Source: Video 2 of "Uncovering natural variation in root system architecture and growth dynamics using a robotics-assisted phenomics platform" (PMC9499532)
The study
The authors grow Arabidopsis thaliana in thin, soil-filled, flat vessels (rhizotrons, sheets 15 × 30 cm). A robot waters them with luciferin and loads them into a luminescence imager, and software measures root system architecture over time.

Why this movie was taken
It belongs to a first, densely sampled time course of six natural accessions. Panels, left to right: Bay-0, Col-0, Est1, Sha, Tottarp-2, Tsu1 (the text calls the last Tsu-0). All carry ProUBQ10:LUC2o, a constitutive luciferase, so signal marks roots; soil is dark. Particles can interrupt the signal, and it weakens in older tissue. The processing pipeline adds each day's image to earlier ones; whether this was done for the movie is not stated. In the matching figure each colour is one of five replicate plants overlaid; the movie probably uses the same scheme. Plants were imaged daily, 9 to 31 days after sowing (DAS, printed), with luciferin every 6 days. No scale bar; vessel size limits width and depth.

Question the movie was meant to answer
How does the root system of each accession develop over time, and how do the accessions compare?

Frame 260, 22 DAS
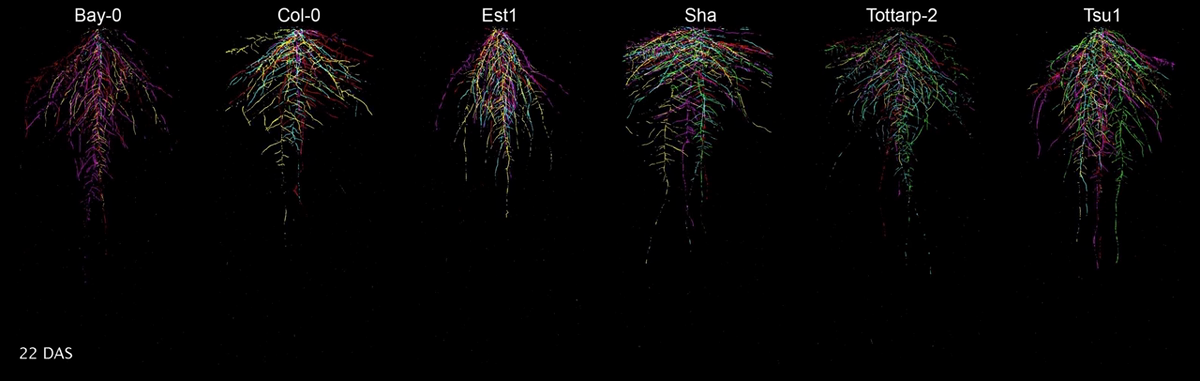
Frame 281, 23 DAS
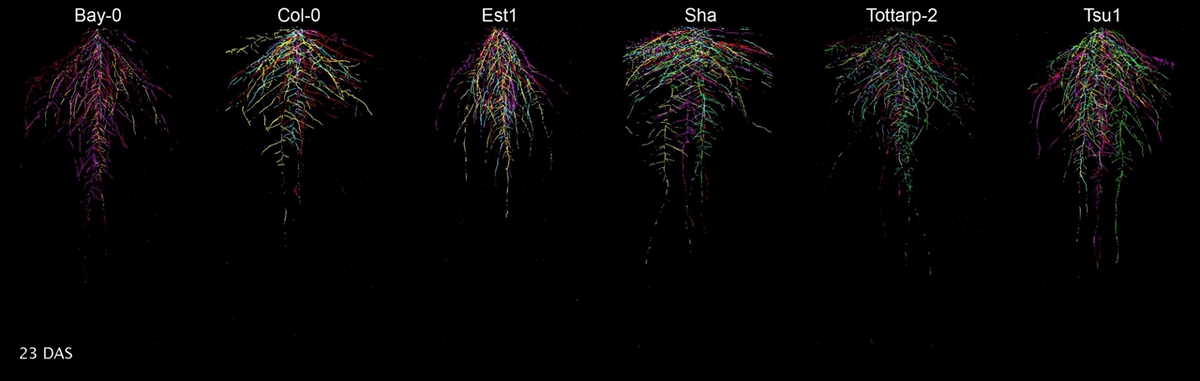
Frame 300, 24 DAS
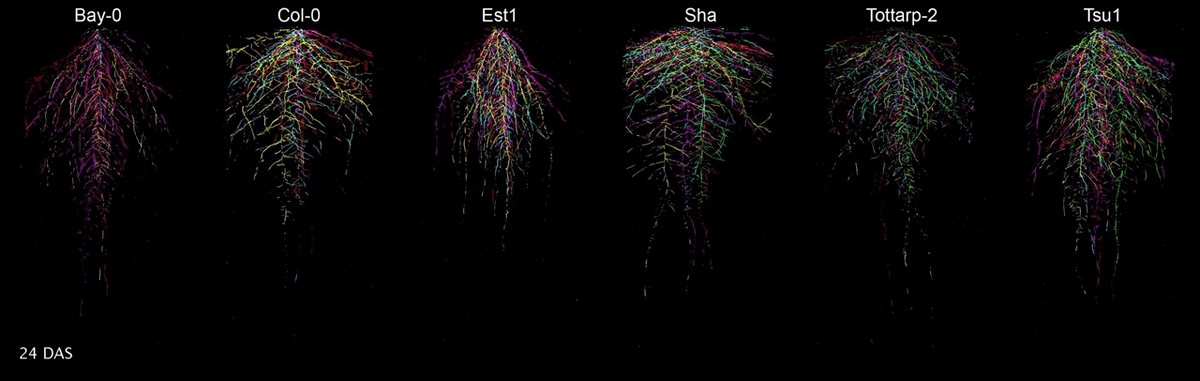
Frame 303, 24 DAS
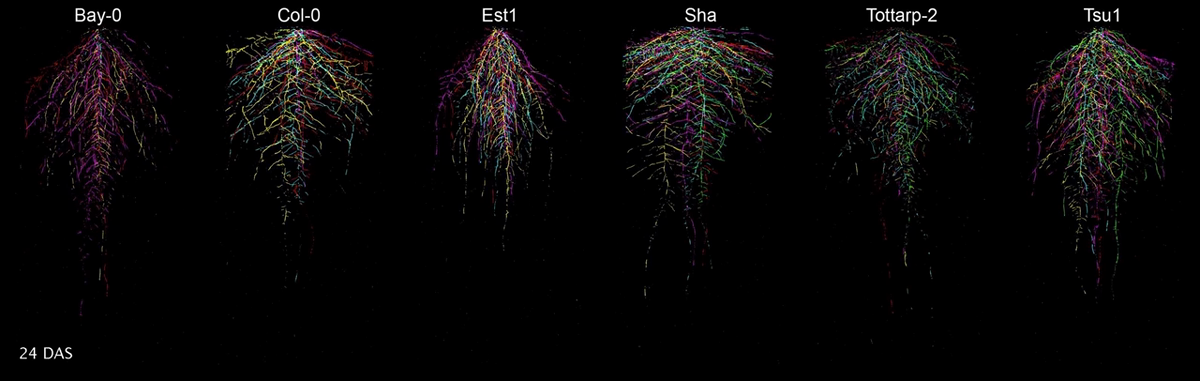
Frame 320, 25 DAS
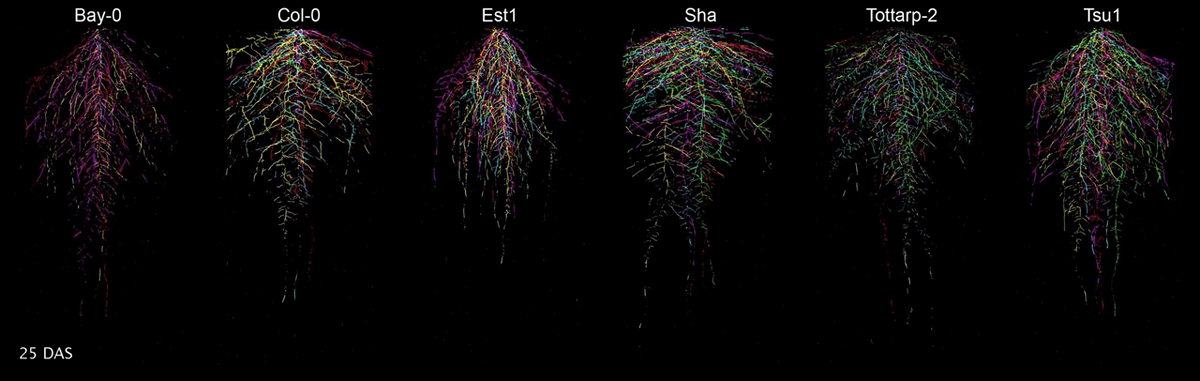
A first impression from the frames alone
A cluster of side roots appears where the Est1 primary had kinked. Seen: at 22 DAS the Est1 primary ends in a short zigzag kink. By 24 DAS the tip has passed it and continues downward. At 25–26 DAS a compact star of short side roots stands at what looks like the same place, denser than on the axis just above and below. Established: bending an Arabidopsis root can induce laterals at the bend, through local auxin redistribution in pericycle and vascular tissue. Inference: a soil obstacle bent the primary, and this may have fixed a branching site about three days before the side roots became visible. If so, obstacles encountered by the tip are written into later architecture in soil, not only on agar. This is one site in an overlay and lies in the dimmer lower half, so chance is not excluded.

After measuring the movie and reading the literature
Root-branch cluster at a kink is only temporary
In one Arabidopsis root in soil, a small two-sided cluster of side roots appeared where the tip had zigzagged three to four days earlier, but it stood out for only a few days, next to a poorly imaged band, and by day 31 the root below was just as branched.

A root tip turned aside by a stone might remember the turn by branching there. The first reader saw one possible case, in the Est1 accession. The deciding test, single plants in raw images, could not be run. What follows rests on one site.

The sequence is real. At 22 days the newest piece of the leading axis jogs sideways by about two pixels. The tip passes on, and at 25-26 days branches of the same colour stand at the same rows.

The denser branching is brief. At 26 days the site holds 14 branch pixels, against 5 and 6 in the bins above and 8, 8 and 4 below; the bin at row 190 already has 18. By 31 days the site has 22 and the bins below have 22, 22, 22 and 23. No lasting extra branching site can be seen.

The thin stretch above has a technical look. Near row 196 lit signal falls by about 40% at 31 days, in five of six panels, close to where Fig. 2 shows the upper and lower camera images joined. That the two are the same is inference. The seam does not explain the tissue below, which is younger. Compared at equal age, the kink leads four datable lower bins at day 4 (14 against 8, 12, 7 and 8) but not at day 5 (15 against 15, 17, 12 and 13).

Some results favour the first reader. The kink reached ten flank pixels in four days, against four to seven in the bins above, and its contrast is narrowly the highest of nine axes once divided by total branch signal, though five of eight other axes exceed it in raw contrast. Across 107 young pieces crookedness weakly predicted later branches (p 0.034), but not after adjusting for depth and day (p 0.26 and 0.32). Branches are equal on both sides, 12 and 12, where bends favour the convex side; a zigzag has two convex sides, so this is weak. One pixel stays black with signal first on its right and later on its left, so the kink may be partly optical.

The source paper's figures of this experiment show whole-plant traits and overlays, not branching sites. The nearest paper already reports clustering at bends, including soil-grown lupin. Video 3 is too coarse to help.

I put ordinary branching seen through uneven detection and age at 65%, an effect of the bend at 20%. The cause of the kink and of the branching is untested.

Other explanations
1. The bend advanced or positioned laterals (the first reader's idea), about 20%. For: exact position, same colour, 3-4 days' delay, a lead at day 4, highest normalised contrast, raw trend across 107 pieces (rho 0.20, p 0.034 at +3 days; 0.19, p 0.055 at +4). The mechanism is established on agar. Against: no lasting excess, no trend after adjustment, two-sided branches (12/12) where bends favour the convex side. The last point is weak, since a zigzag has two convex sides. The crookedness test is also weak: pieces are few pixels wide.

2. The kink and star centre are partly optical (particle in front of the root, front/back misregistration, or video sharpening), about 10%, and can coexist with the others. For: pixel (506,212) stays 0 while signal appears first to its right, from 26 DAS to its left; particles interrupt roots and views are merged; the original method corrects small camera misalignments. Against: only 2 such deep holes existed at 26 DAS in all panels (17 by 31 DAS), and branches extend beyond the ring.

3. Another replicate's branches: below 5%; same yellow hue and attached to the axis, but dim pixels lose colour.

4. Timing by detection: 22 DAS is held through 23 DAS with one large update at frame 300, and the paper's raw length per day spikes near 25 DAS. This could affect the apparent delay, not the position.

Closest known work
PMC4762386 (Kircher & Schopfer 2015), opened by passages, is nearest: laterals sit on the convex side of bends caused by obstacles, gravity or hand; bending sets position, not number; they can cluster at bends. Its Fig. S4, known from its title only, reports this in soil-grown white lupin. Same: a bend with a local cluster, also in soil. Differs: convex-sided and controlled, against one two-sided, overlaid Arabidopsis site. What would be new is only Arabidopsis in soil, and this movie does not establish it.
PMC4762393 (Scheres & Laskowski 2016), read: commentary; curvature sets position, frequency is independent.
PMC4589753 (GLO-Roots 2015), opened by passages: same imaging; no bend-branching test in the passages returned.
Ditengou 2008 and Laskowski 2008: known through citations only; searches 29 and 30 did not return the articles.

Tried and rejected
Convex bias by left/right counts: none. Crookedness versus later flank signal, 107 pieces: raw trend, lost after adjustment; below the seam n=50, p 0.41 and 0.24. The visible Est1 case scores at the 93rd percentile for crookedness and the 82nd and 68th for later flank signal, so the measure can see it. Pooled over all 14 other bins, 5 of 14 match or exceed the kink at day 4, 5 of 14 at day 5 and 2 of 13 at day 6, but several of those bins are late-dated, which inflates them. Rows of the peaks on other axes are not used as evidence, because the search window began at the seam. Background between panels was zero and could not locate the seam. Checks failed and were repeated as 5 and 34.

